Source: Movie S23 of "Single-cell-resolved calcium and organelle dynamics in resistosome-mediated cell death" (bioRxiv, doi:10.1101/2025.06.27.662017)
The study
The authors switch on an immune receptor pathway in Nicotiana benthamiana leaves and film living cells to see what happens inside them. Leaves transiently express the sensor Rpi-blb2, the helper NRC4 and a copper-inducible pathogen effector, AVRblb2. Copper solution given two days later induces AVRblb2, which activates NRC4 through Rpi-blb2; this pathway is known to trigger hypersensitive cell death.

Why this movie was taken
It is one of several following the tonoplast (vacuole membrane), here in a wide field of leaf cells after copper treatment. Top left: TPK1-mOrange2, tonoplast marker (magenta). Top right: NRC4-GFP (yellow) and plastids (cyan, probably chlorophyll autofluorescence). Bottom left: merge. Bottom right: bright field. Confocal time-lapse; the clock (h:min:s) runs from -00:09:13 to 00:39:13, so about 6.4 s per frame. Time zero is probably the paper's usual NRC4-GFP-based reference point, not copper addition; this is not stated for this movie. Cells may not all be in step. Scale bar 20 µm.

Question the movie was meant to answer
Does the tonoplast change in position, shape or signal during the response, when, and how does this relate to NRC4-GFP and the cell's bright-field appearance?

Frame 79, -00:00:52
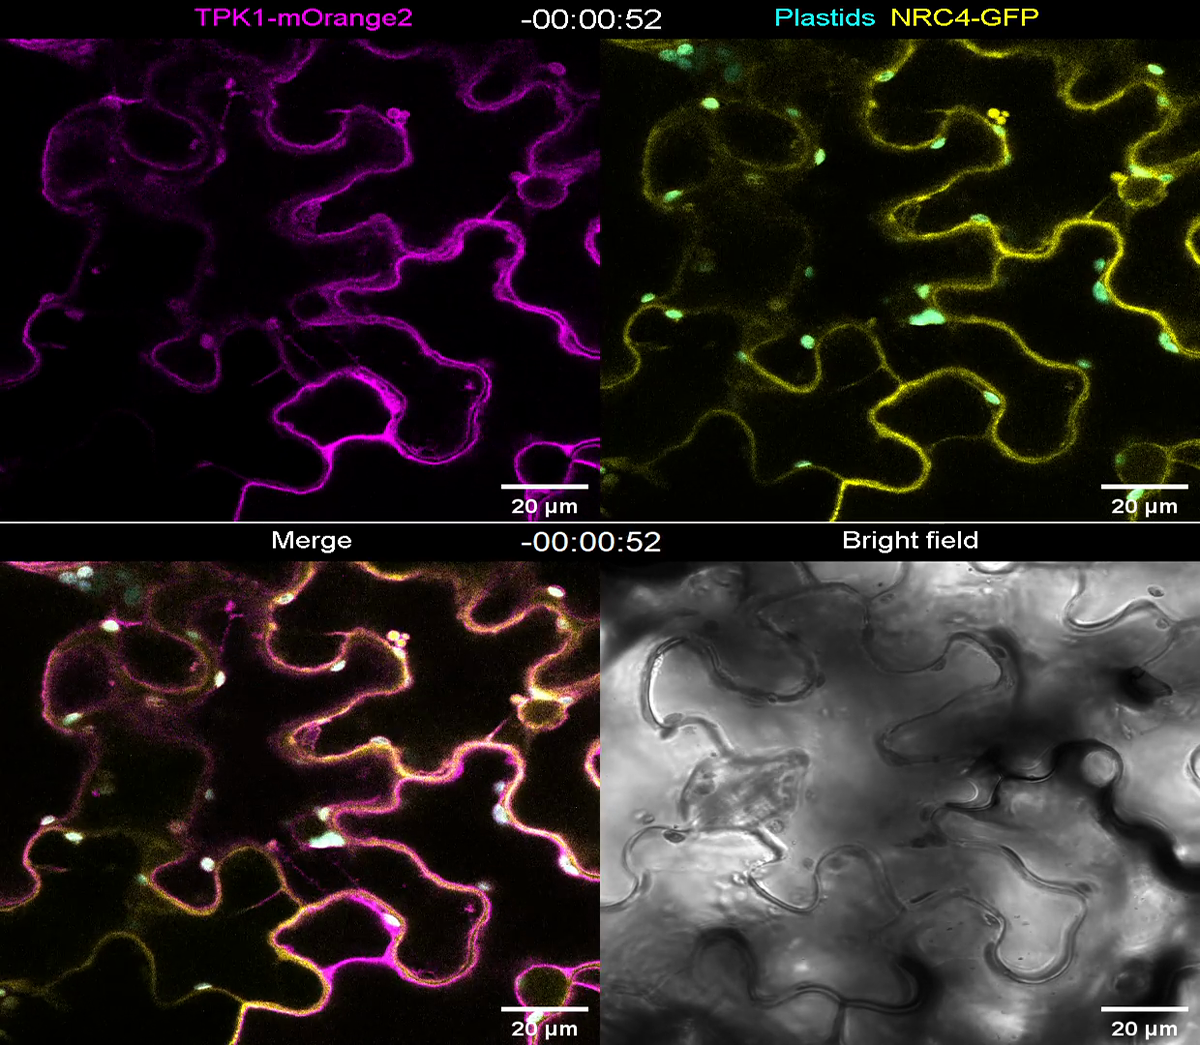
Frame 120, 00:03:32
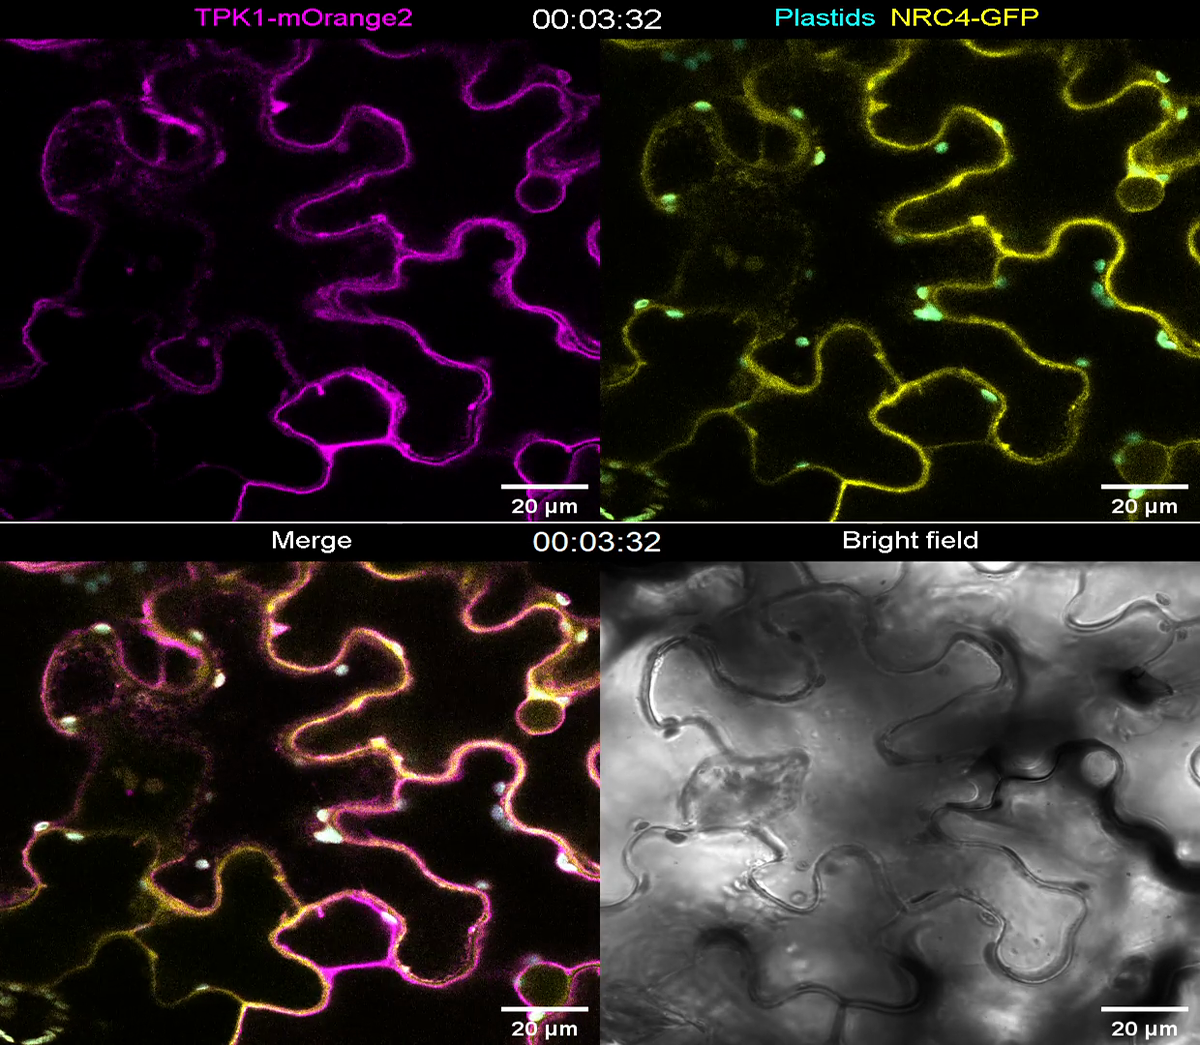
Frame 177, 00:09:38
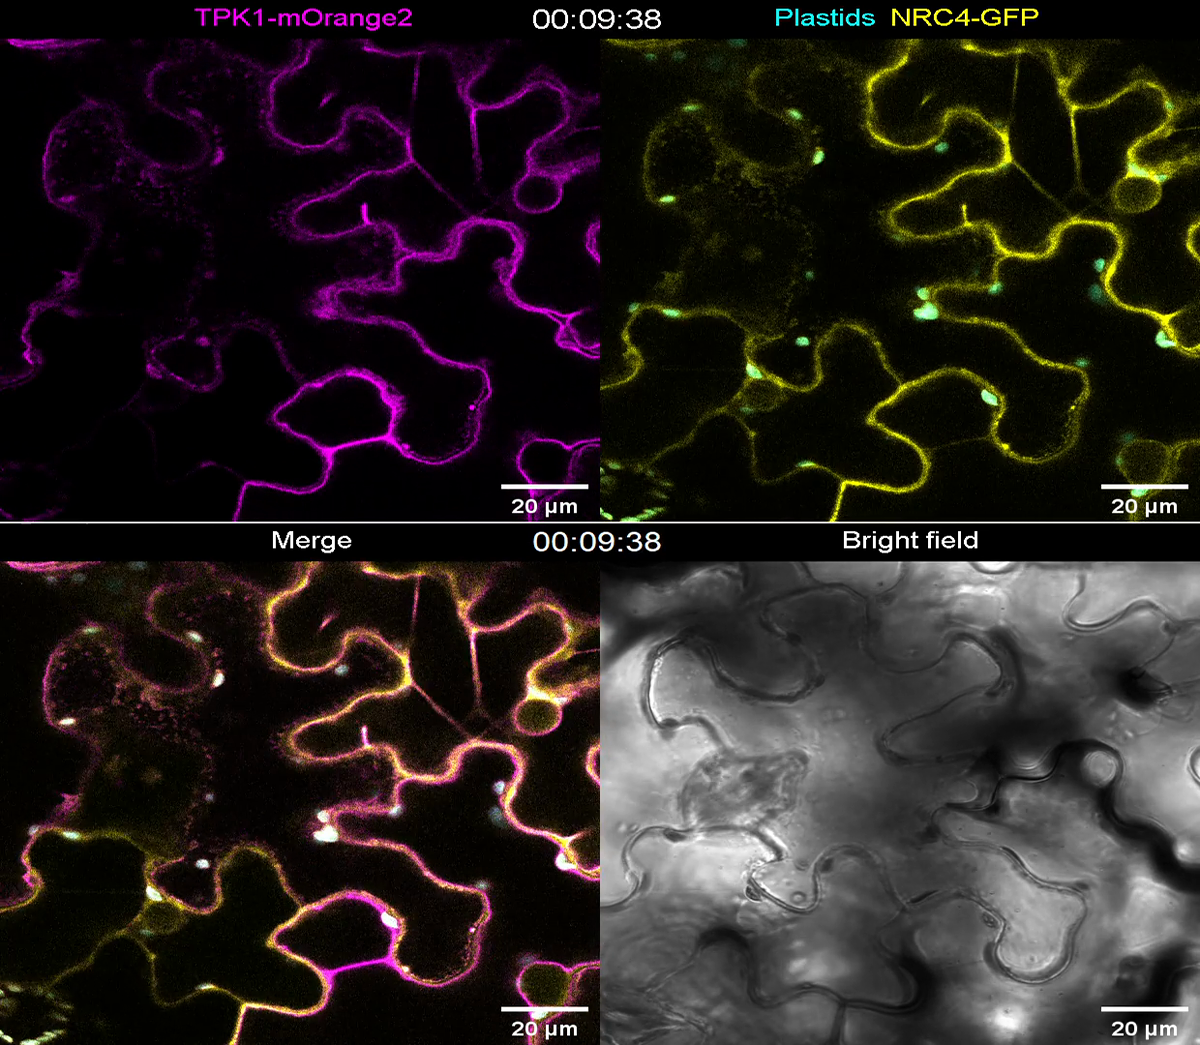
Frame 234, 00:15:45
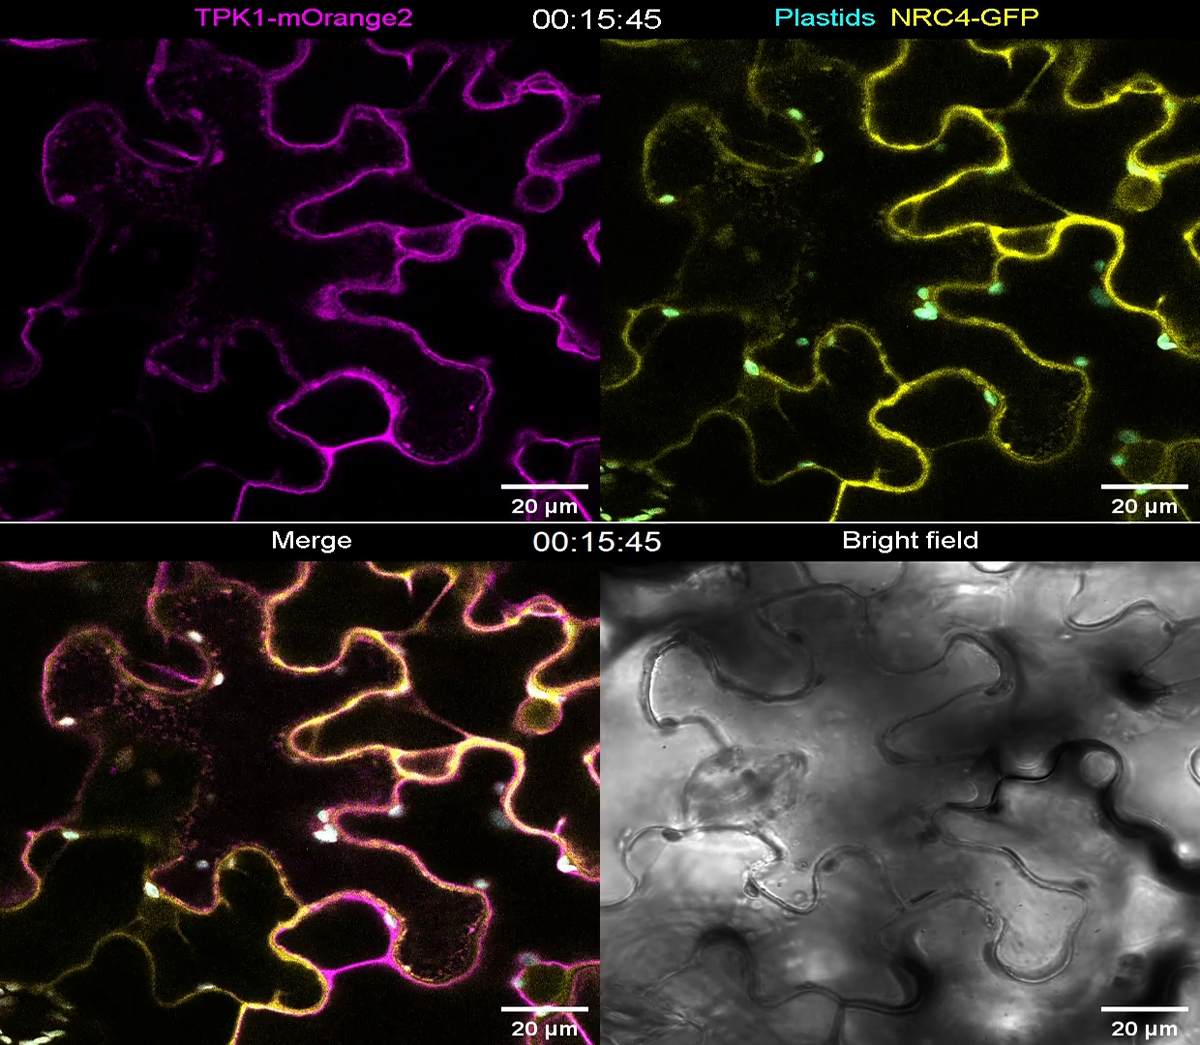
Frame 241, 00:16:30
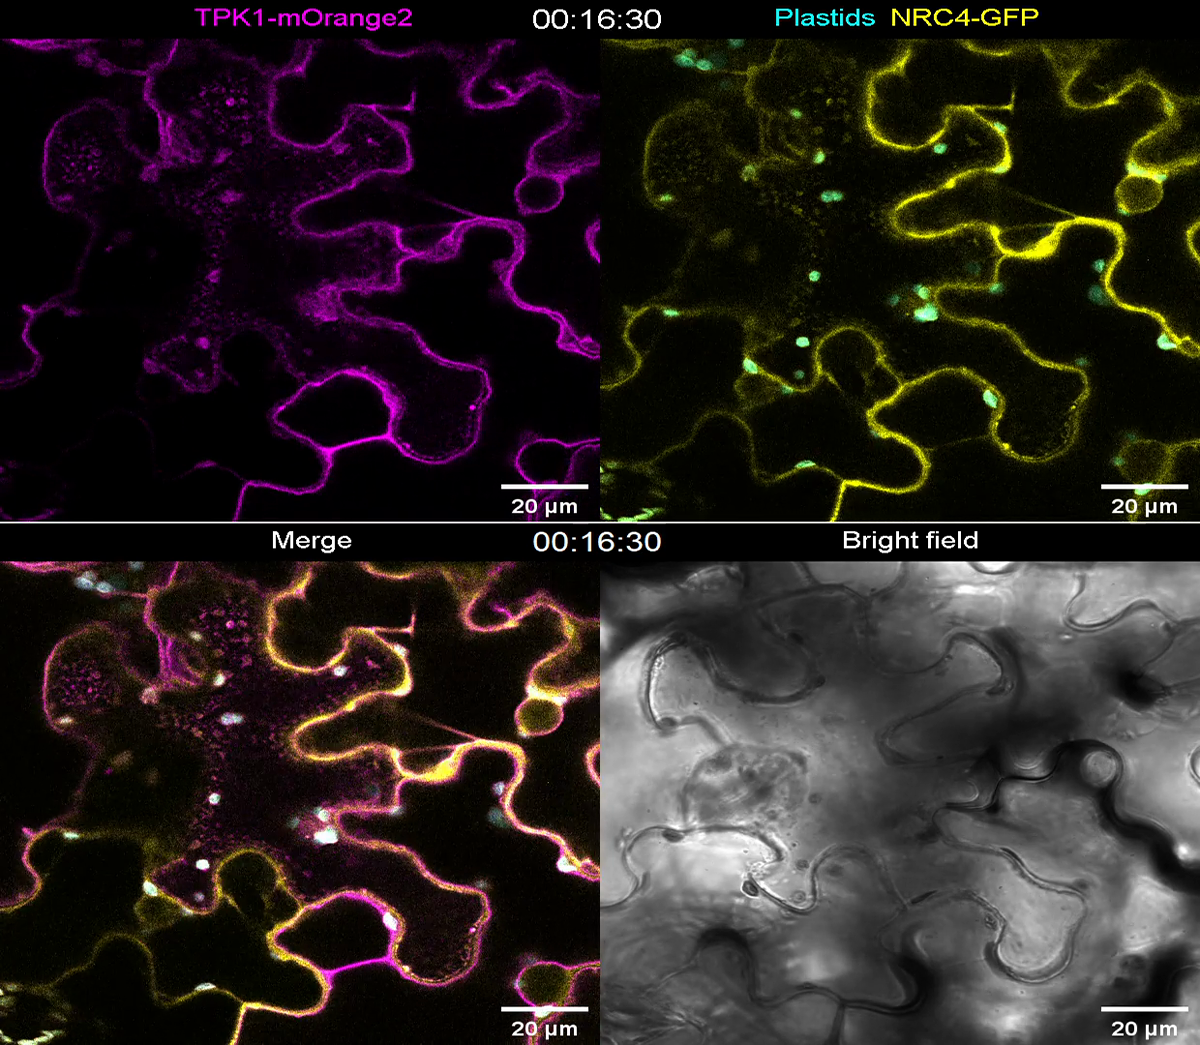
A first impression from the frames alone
Strand loss and motility arrest come many minutes before the protoplast leaves the wall. Seen: TPK1/NRC4-GFP strands thin, bead and vanish between about -03:30 and +01:10 and are never rebuilt. The vacuole then stays dark and the protoplast stays pressed to the wall until about 17:30. Inference: loss of cytoplasmic motility and loss of turgor are separate steps, with a long interval in which the cell is arrested but still compartmentalised. The neighbours keep remaking strands, so this is not field-wide damage. Calcium entry or actin failure are candidate causes, but neither is imaged.

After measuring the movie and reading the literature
Dying cell loses strands before it shrinks
In one leaf cell killed by an immune receptor, the cytoplasmic strands crossing the vacuole break up about 15 minutes before the cell's contents pull off the side walls, an order of events the source paper already reports and illustrates with this same cell.

What could not be tested comes first. Turgor, calcium and actin are not imaged in this cell, there is no z-stack of it, and no negative-control tonoplast movie exists in the set. The mechanism is therefore inferred throughout.

A leaf epidermal cell is mostly vacuole, crossed by strands of cytoplasm that streaming keeps remaking. In the one cell of Movie S23 that retracts, these strands bead and disappear around time zero. Their area in the cell's neck falls from 1213 px to 55 px by 1.5-3.6 min and then to almost nothing. For the next 11 minutes they score in at most 2 of 106 frames in three regions, against 82 and 65 of 106 in two neighbours; a third neighbour scores 0, having been nearly strand-free all along. The side wall releases abruptly at 17.3-17.7 min.

Two details of the first reading are off. Remnants last to about +2 to +3.5 min, and the vacuole region starts to fill with punctate cortex from 14.6-16 min, before the sides detach.

General arrest is less secure than strand loss. Residual GFP change is lower in all three dying regions than in five neighbour regions after 3 min, but simple texture and plastid correlations overlap with neighbours, and parts of the cortex settle only by 3-9 min.

The repeat is partial. Strand breakup near time zero occurs in 2 of 3 other tonoplast movies, but the whole sequence is seen in 0 of 3, since S17 and S19 end before clear detachment. In S17 loss was gradual, 11 of 114 later frames still scored, and one neighbour also lost its strands late. S18 shows marginal gaps within about 5 min, so a long interval is not universal.

The idea that turgor persists through the interval is an open inference, about even odds. Wall contact is not pressure, and wall displacements were too noisy to decide. 'Still compartmentalised' fits the paper's Fig. S12, where nuclear BFP stays in the cytosol at 15.85 min in another cell, but the tonoplast label here turns patchy early.

The source paper already contains the finding. Its text gives the order, Fig. 7D shows this same cell, Fig. 3B plots delayed membrane separation after the calcium spike, and Fig. S15 draws strand disruption at zero and shrinkage near 30 min. The nearest other paper opened, on lace plant death, reports a different order.

What remains is a short lead of vertical sinking over sideways release, in one cell and one plane.

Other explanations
(1) Turgor falls early but adhesion or lack of external fluid delays visible separation: not excluded, about 40-45%. Bright-field wall shifts were mostly about 0.1-0.2 um from 2 to 14 min, near noise, and shifts around collapse occur in neighbours too. (2) Strands only left the focal plane: about 5-10%. Beading and fragmentation occur in place, and Fig. 6G shows the same in a maximum projection of another cell; no stack of this cell exists to settle it. (3) Bleaching hides strands: under 5%; neighbours' strands stay visible while their TPK1 fades. (4) The later lumen filling is a stage focus shift: about 10%; neighbour lumens and bright-field sharpness do not change then. (5) Strands are simply sparse by chance: about 3%; a strand-free neighbour exists, but this cell's loss comes with beading.

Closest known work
Nearest: the source preprint (opened), same cell and same order. Nearest other paper opened: PMC3466136, lace plant developmental death (selected passages): a live ordered sequence with tonoplast then plasma-membrane collapse, but strands increase early and organelle-aggregate motion stops after tonoplast collapse, the reverse of here. Not opened, abstracts only: PMC4302576 (lace plant induced versus developmental death) and PMC11467418 (PML5 NLR death at the vacuole). Left as new: only the 1.3-3 min lead of cortical sinking over side-wall release, in one cell.

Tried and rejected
Wall displacement as a turgor proxy: first script failed; rerun too noisy and non-specific. Texture correlation as an arrest test: neighbour control added, overlaps in TPK1, separates only in the GFP change ratio. Plastid correlation: weak contrast. NRC4 granularity rises at two dying margins around -1 to +1 min (0.396 to 0.466; 0.381 to 0.455), not clearly in neighbours; this fits time zero as puncta onset but may include beading strands. Nuclear-void intensity did not date nuclear collapse: it rose to 8.1 and then fell again. S17 strand count gave gradual, incomplete early loss. Literature searches found no closer open paper.

